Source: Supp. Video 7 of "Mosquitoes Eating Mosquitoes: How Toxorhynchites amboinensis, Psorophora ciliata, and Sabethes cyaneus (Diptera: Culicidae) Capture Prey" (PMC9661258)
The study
The authors use high-speed filming through a microscope or macro lens to see how the aquatic larvae of three predatory mosquito species take other mosquito larvae as prey.

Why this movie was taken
It is one of the recordings of Tx. amboinensis, an obligate predator. A last (fourth, L4) instar Tx. amboinensis from a laboratory colony was placed in water in a well slide. A live fourth instar Aedes larva (Ae. aegypti according to the paper's figure for this species) was held by its anal papillae in fine jeweler's forceps and presented in front of it. The forceps and the larva they hold are therefore the prey side; the other larva is the predator. Single view, ordinary light, no stains or markers; colour 16 mm film through a stereomicroscope at 0.75x, 340 frames per second, later transferred to video. The label says playback is slowed to 50%; many file frames are repeats. No clock or scale bar is seen in the frames supplied.

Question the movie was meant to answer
Which parts of the predator's body and head move when it takes prey, and how and when do they move?

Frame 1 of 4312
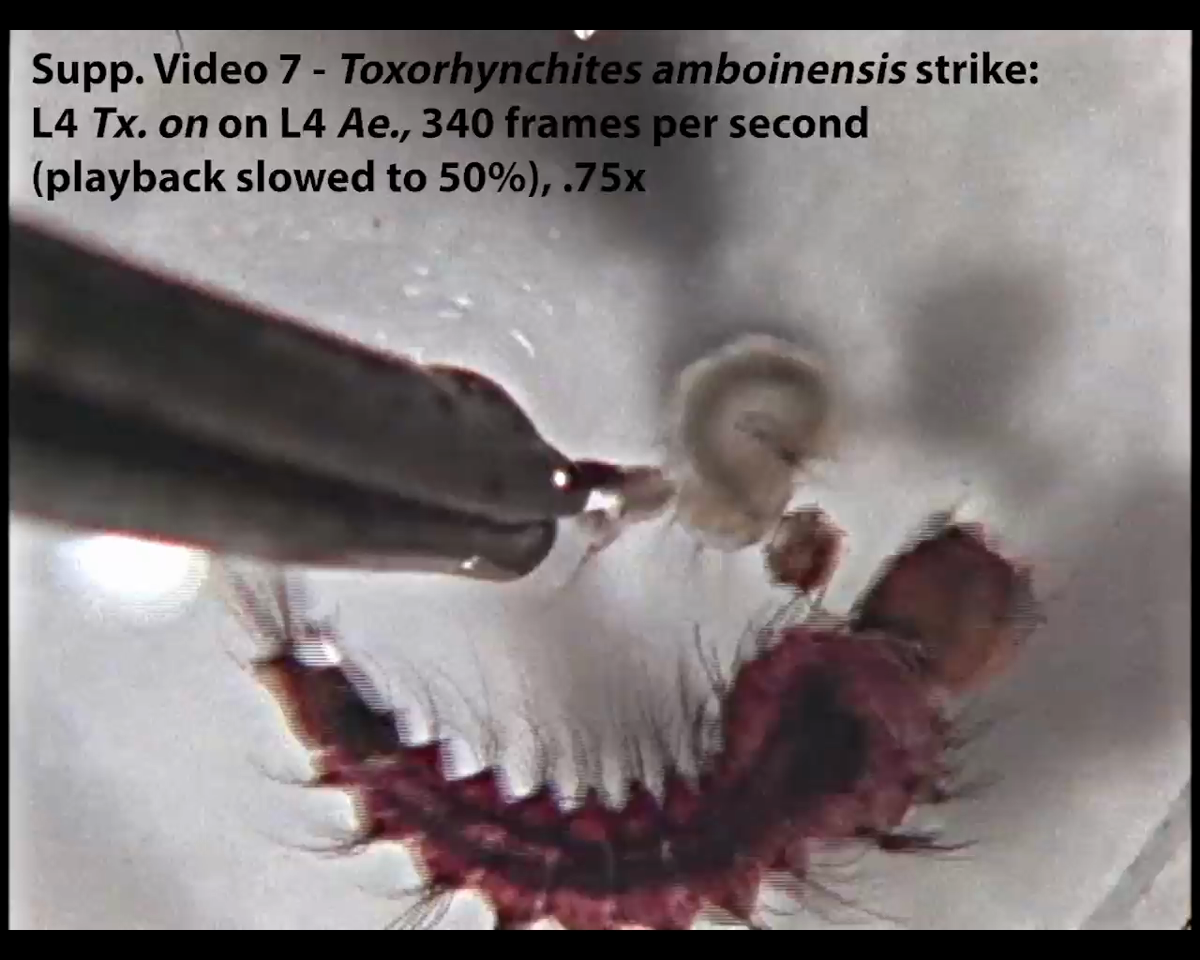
The predator is a last-instar Toxorhynchites larva, an aquatic ambush hunter with a heavily sclerotized head capsule, a broad thorax, and a flexible abdomen whose tubercles carry long stiff setae. In related work, such larvae wait almost still, sense nearby prey largely through water movement, and seize it with toothed mandibles, aided by lateral palatal brushes that are grasping filaments rather than the filter-feeding fans of most mosquito larvae. The proposed power source is abdominal contraction, which would drive hemolymph forward, push the head out on its neck membrane and help open the brushes. This movie tests when the body, neck and head move relative to one another.

The predator is now within striking range but has not captured the prey. Its body bends in a deep arc with the concave side toward the Aedes larva, and its head, at the end of the thorax, lies just beyond the prey's small head with clear water between them. The bend may be active aiming toward a stimulus or simply its posture in the well; one frame cannot decide. Dark material inside the thorax is probably gut contents. The tethered Aedes curls its pale body, perhaps struggling, which would supply the water disturbance a predator detects. The mouthparts are not resolved, so whether they are opening is unknown.

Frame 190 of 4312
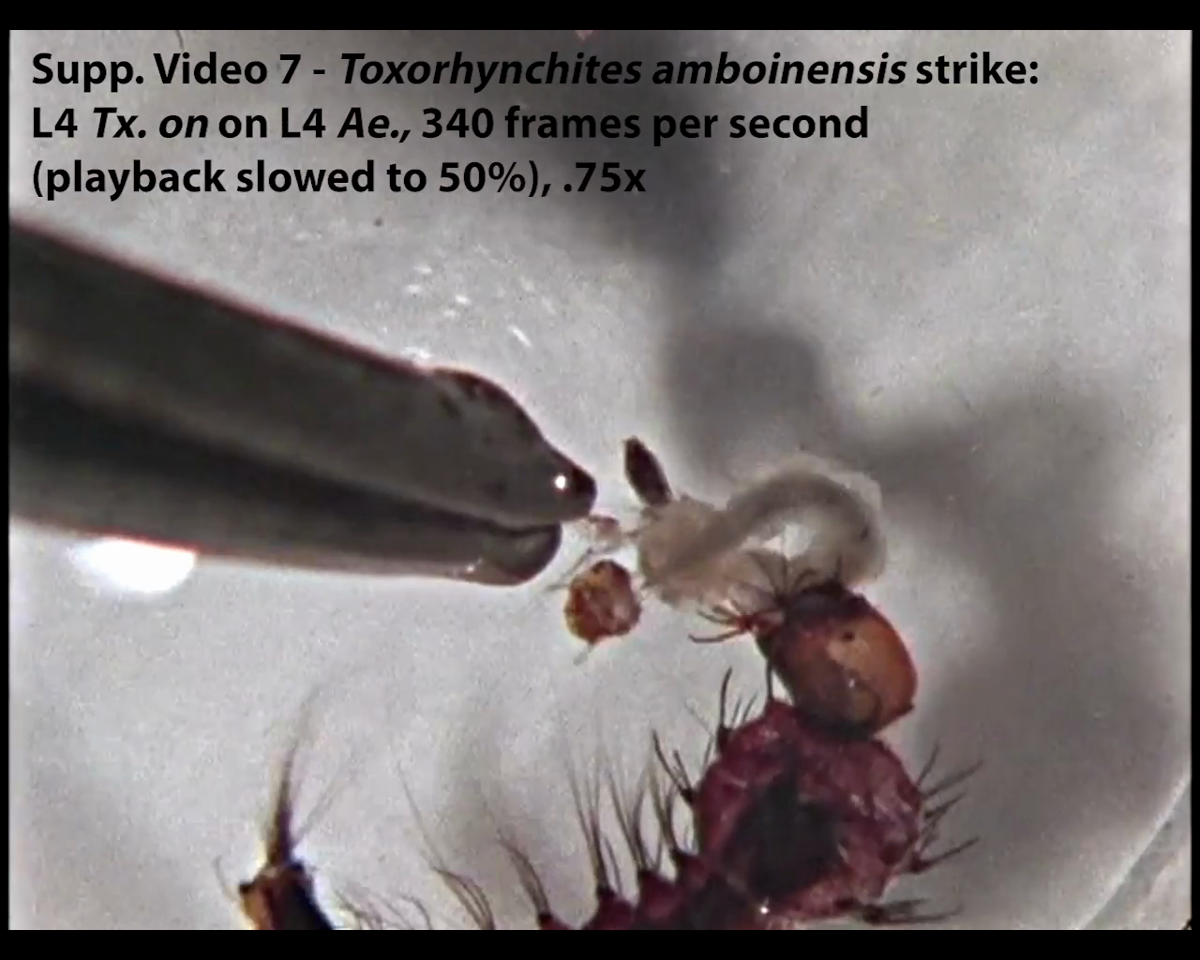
The predator has struck and now holds the Aedes larva by its body. Head and abdomen first move in the same step. The abdomen bends into a tighter U, bringing its tail end about a quarter closer to the thorax, while the head swings toward the prey and shoots clear of the thorax by roughly a fifth of its own length. The almost transparent gap is probably stretched neck membrane filled with hemolymph. This fits a hydraulic mechanism, but whether abdominal contraction starts first is not resolved, and pressure is inferred, not seen.

Before contact, a dark pointed rod, probably a lateral palatal brush just starting to open, already reaches from the front of the head toward the prey. Filaments then fan over the prey's flank while the neck is still extended. The neck begins to shorten with the abdomen still tightly bent, so retraction does not wait for the abdomen to relax. It hauls the prey in, presumably with the mandibles clamped. The abdomen starts to unbend only about as the head reseats, then swings away, while the brush filaments stay spread.

The prey's head whips past the predator's head toward its own tethered tail, by struggling or by being swept along, and its dark siphon swings upright.

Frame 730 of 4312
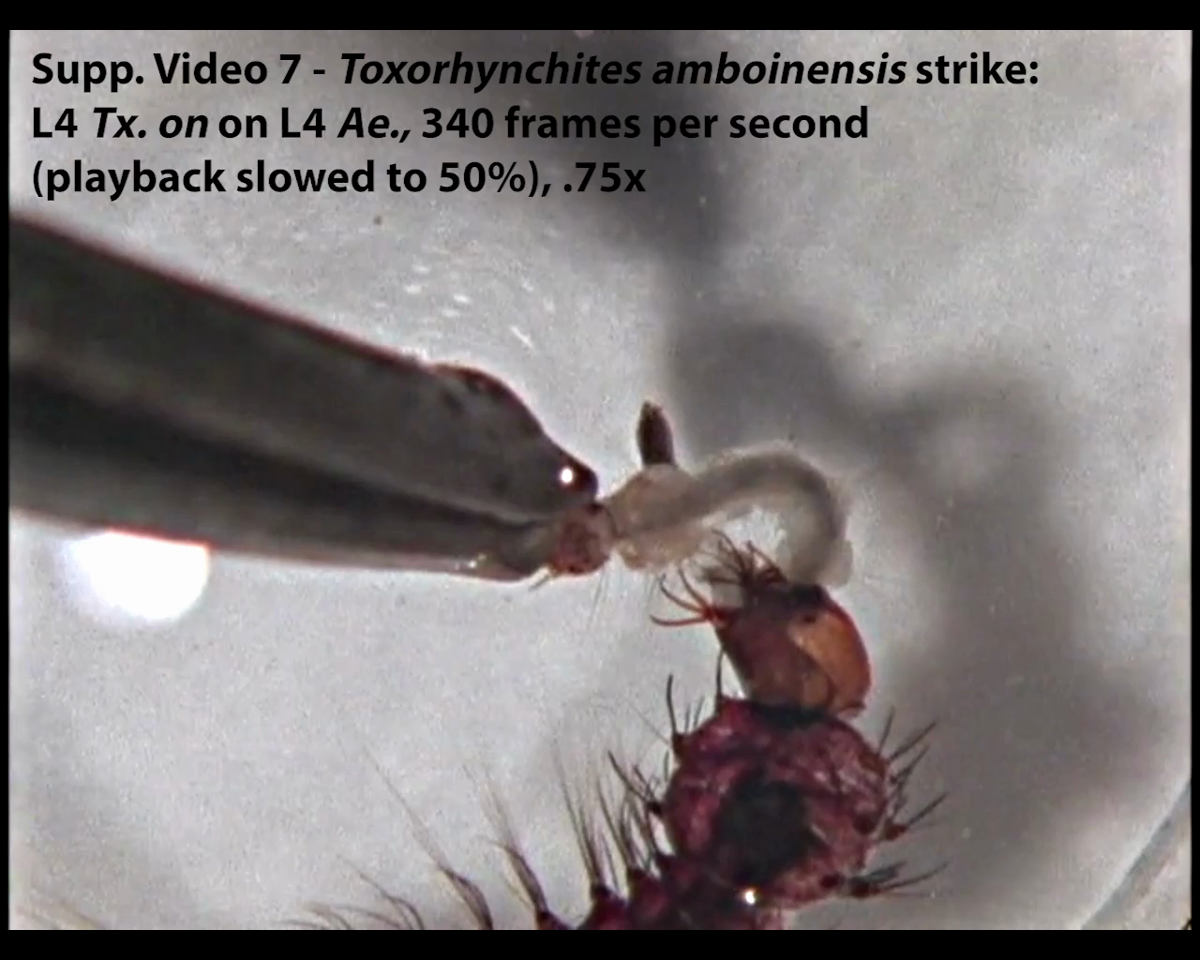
The predator has moved from capture to holding: it keeps the bent middle of the Aedes larva at its mouthparts, with its head seated close to the thorax and no second neck extension visible. Its abdomen swings further away until the tail end leaves the view, so holding evidently does not require the strike posture. The presumed palatal brush filaments nevertheless stay spread and curved, several of them standing clear in the water. If abdominal pressure helped open them, something else may now keep them open, perhaps residual pressure, their own stiffness or contact with the prey. The hidden abdomen leaves this unsettled.

The predator's head gradually turns, exposing more of its darker side, as head and thorax shift slightly toward the forceps. This could be a grip adjustment or passive twisting by the tethered prey. The prey's head moves up against its held tail end and its siphon turns more upright, which could be active curling or displacement by the predator. Chewing and swallowing are not discernible.

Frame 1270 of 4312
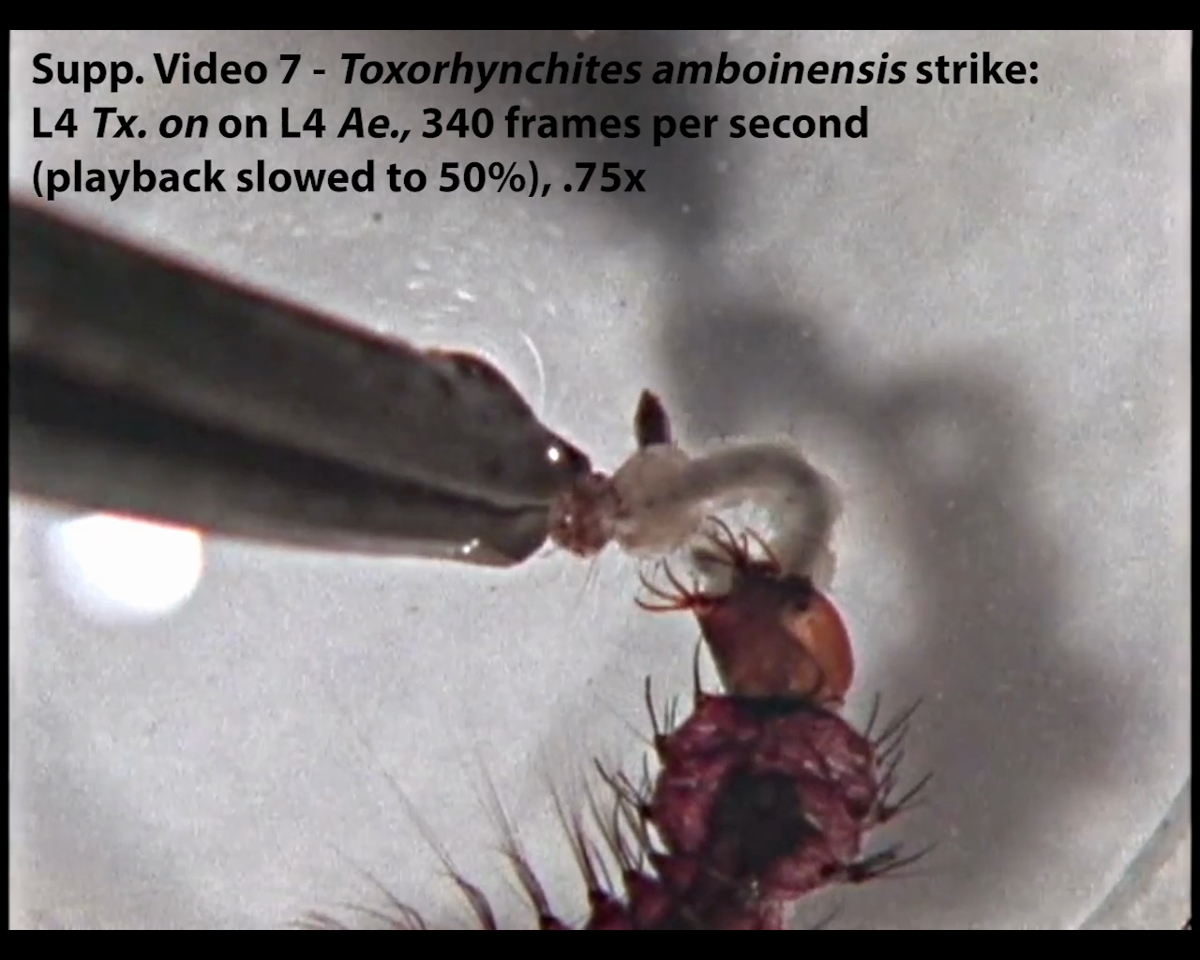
The predator stays in a sustained hold, with no second strike: its head remains seated on the thorax, no neck membrane reappears, and the prey's bent trunk does not advance through the mouthparts. Toward the end, predator, prey and forceps drift slightly the same way, so the grip probably transmits the tether's motion. Clamped mandibles are the likely anchor, though they are hidden.

The presumed palatal brush filaments stay splayed and curved, several still touching nothing. Contact with the prey alone therefore cannot explain their spread; stiffness or remaining pressure is more likely, but only the front of the abdomen is in view, so its state is unknown.

The Aedes larva's apparent head first rises beside its held tail end, showing a different face, then stays nearly still and finally dips a little, while its siphon remains upright. These could be weak struggles, but small tugs or forceps movement could also produce them, so whether the prey is still resisting is uncertain. Feeding is not yet evident.

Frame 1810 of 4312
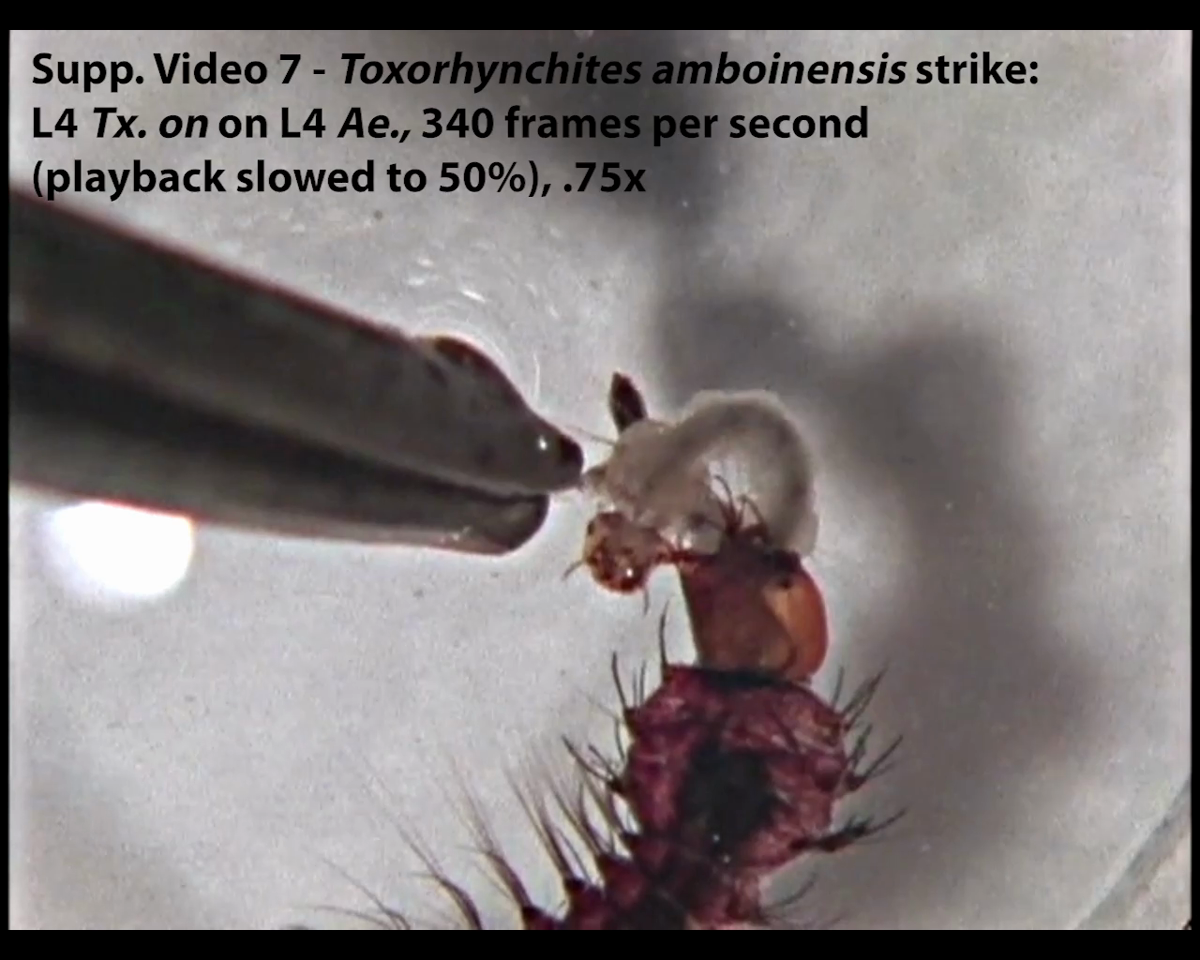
The Aedes larva is probably still alive and bending its front end while held by the middle. Its head swings away from the forceps and its own tail end toward the predator, quickly at first and then more slowly, ending beside the predator's outer brush filaments. The short projections on the head become clear, and the arch of the trunk grows steeper. This arch is the prey's free front body, running from the grip up and over to the thorax and head. The predator's head shows no matching turn or neck stroke, which favours contraction of the prey's own trunk muscles over a pull from the predator. The predator does drift toward the forceps about twice as far as the forceps move, so the tail section behind the grip may slacken, but that alone would not swing the free head. Late on, the siphon tips toward the forceps.

The outer filaments, free in the water before, now overlap the prey's head and look more gathered, either because the head pushes them or because they are folding around it; actual contact is uncertain in this single view. The grip point has not visibly moved along the trunk, so swallowing has still not begun.

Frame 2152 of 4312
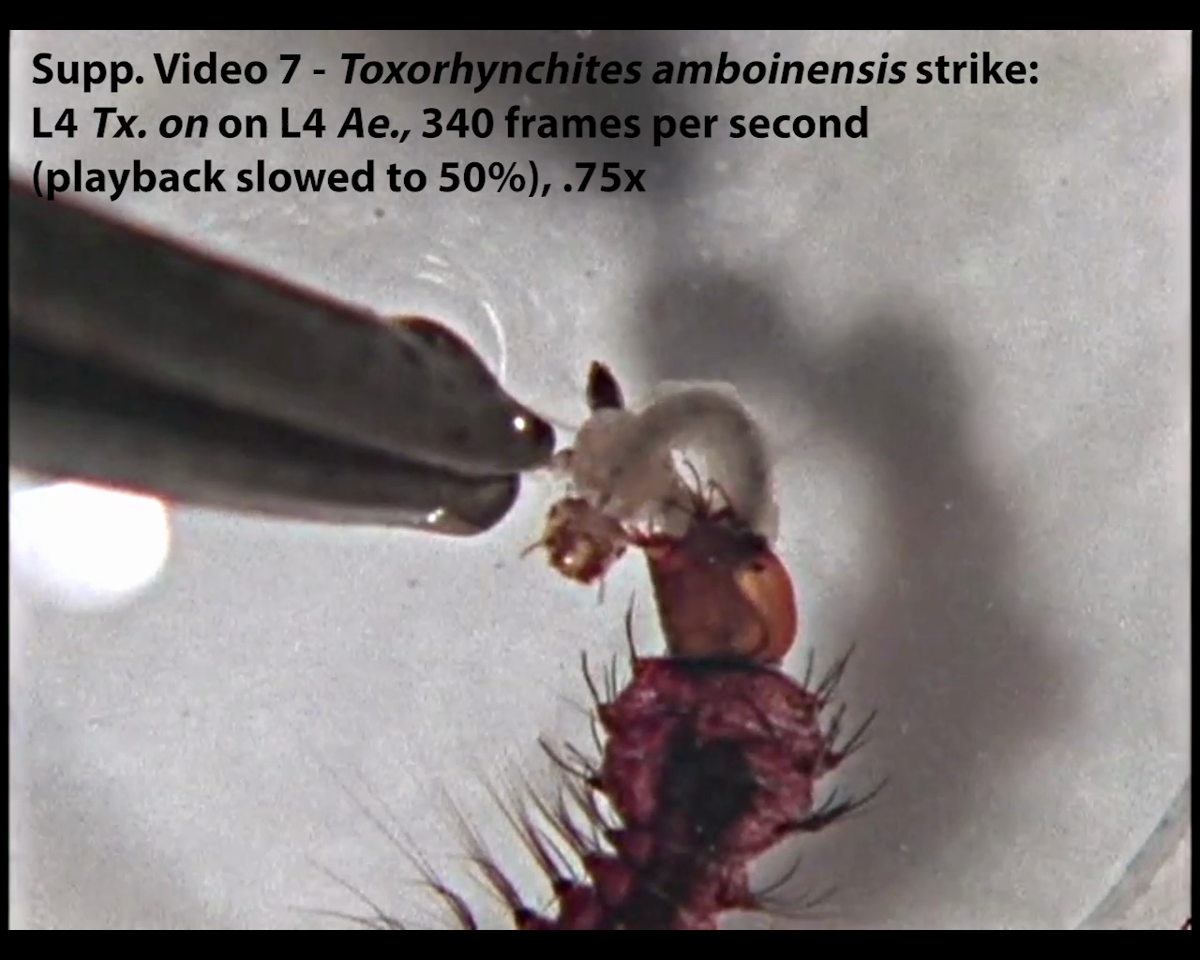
The predator is still restraining its prey rather than eating it, and the hold now works as a firm mechanical link. Forceps, Aedes larva and predator's head and thorax drift together, slowly and steadily toward the forceps side while the well's edge stays put, so the hand holding the tether is probably towing both animals. The load must pass through the predator's mouthparts and neck, yet its head stays seated on the thorax with no membrane drawn out. That suggests the neck is held retracted, probably by muscle, although a gentle tow in water may load it only lightly.

The prey's head tilts slightly and shows a different face, but the arch of its trunk barely changes and no new swing follows. Weak movement or passive twisting could each explain this. The presumed brush filaments remain curved inside the arch and beside the prey's head, without a clear closing stroke. The grip has not advanced along the trunk, so there is still no sign of swallowing.

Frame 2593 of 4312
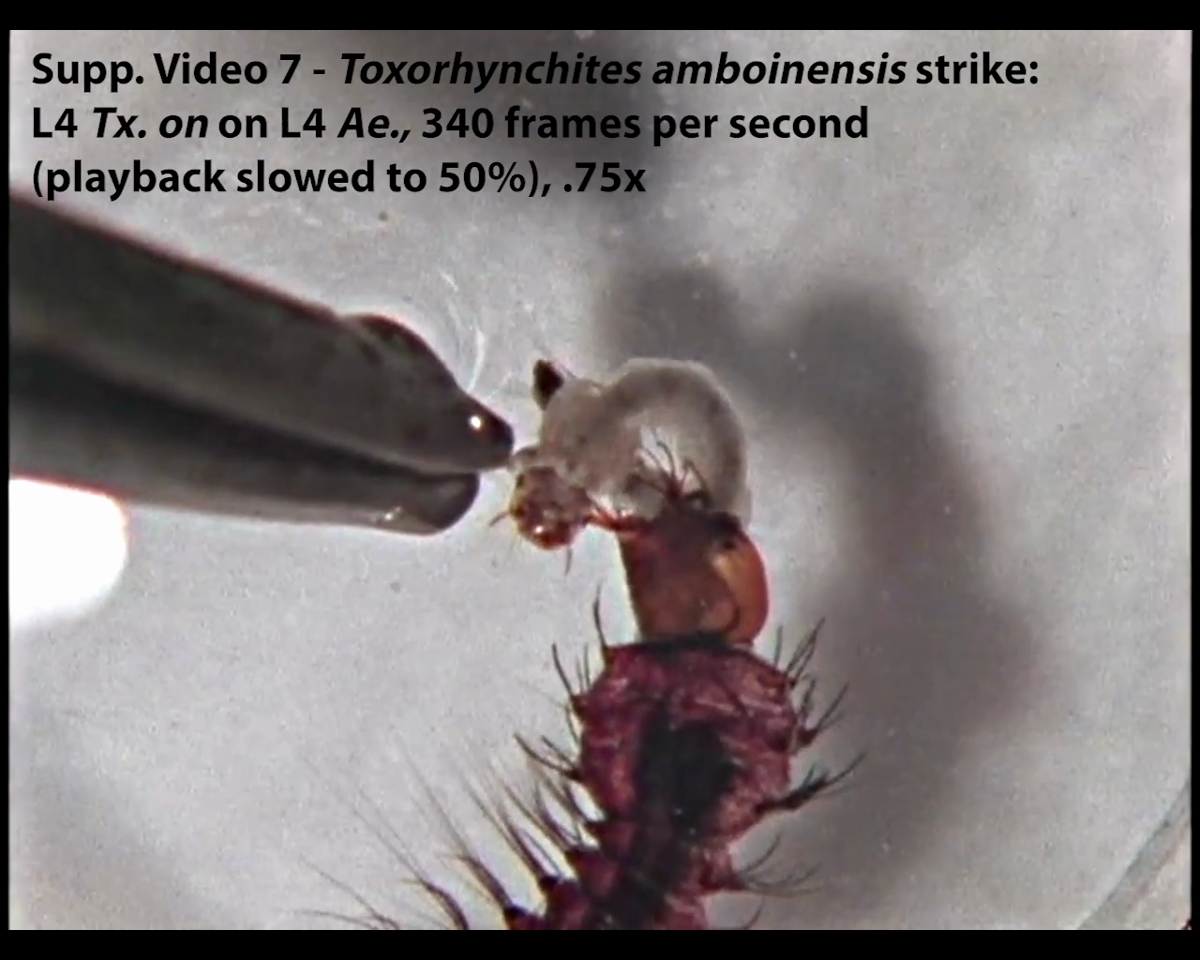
The predator keeps its grip while the tether's pull grows. Forceps, prey and predator again shift in small steps toward the forceps side, but the predator's thorax lags behind the forceps, and the part of its abdomen near the edge of view moves least. Head and thorax are therefore being drawn forward, perhaps straightening the trunk slightly, though active body bending could contribute. Even so, the head stays seated with no neck membrane exposed, strengthening the case that the neck is held retracted.

Late in the interval, the prey's siphon tips toward the forceps and a narrow strand of its tail end appears between forceps and body, as if the anal segment or papillae were taut. Its head rises beside its tail, either weak curling or a passive result of this pull.

The presumed brush filaments inside the arch look more separate, but the shifted trunk may simply expose them better. The trunk advances no further through the mouthparts, so ingestion is still not evident.

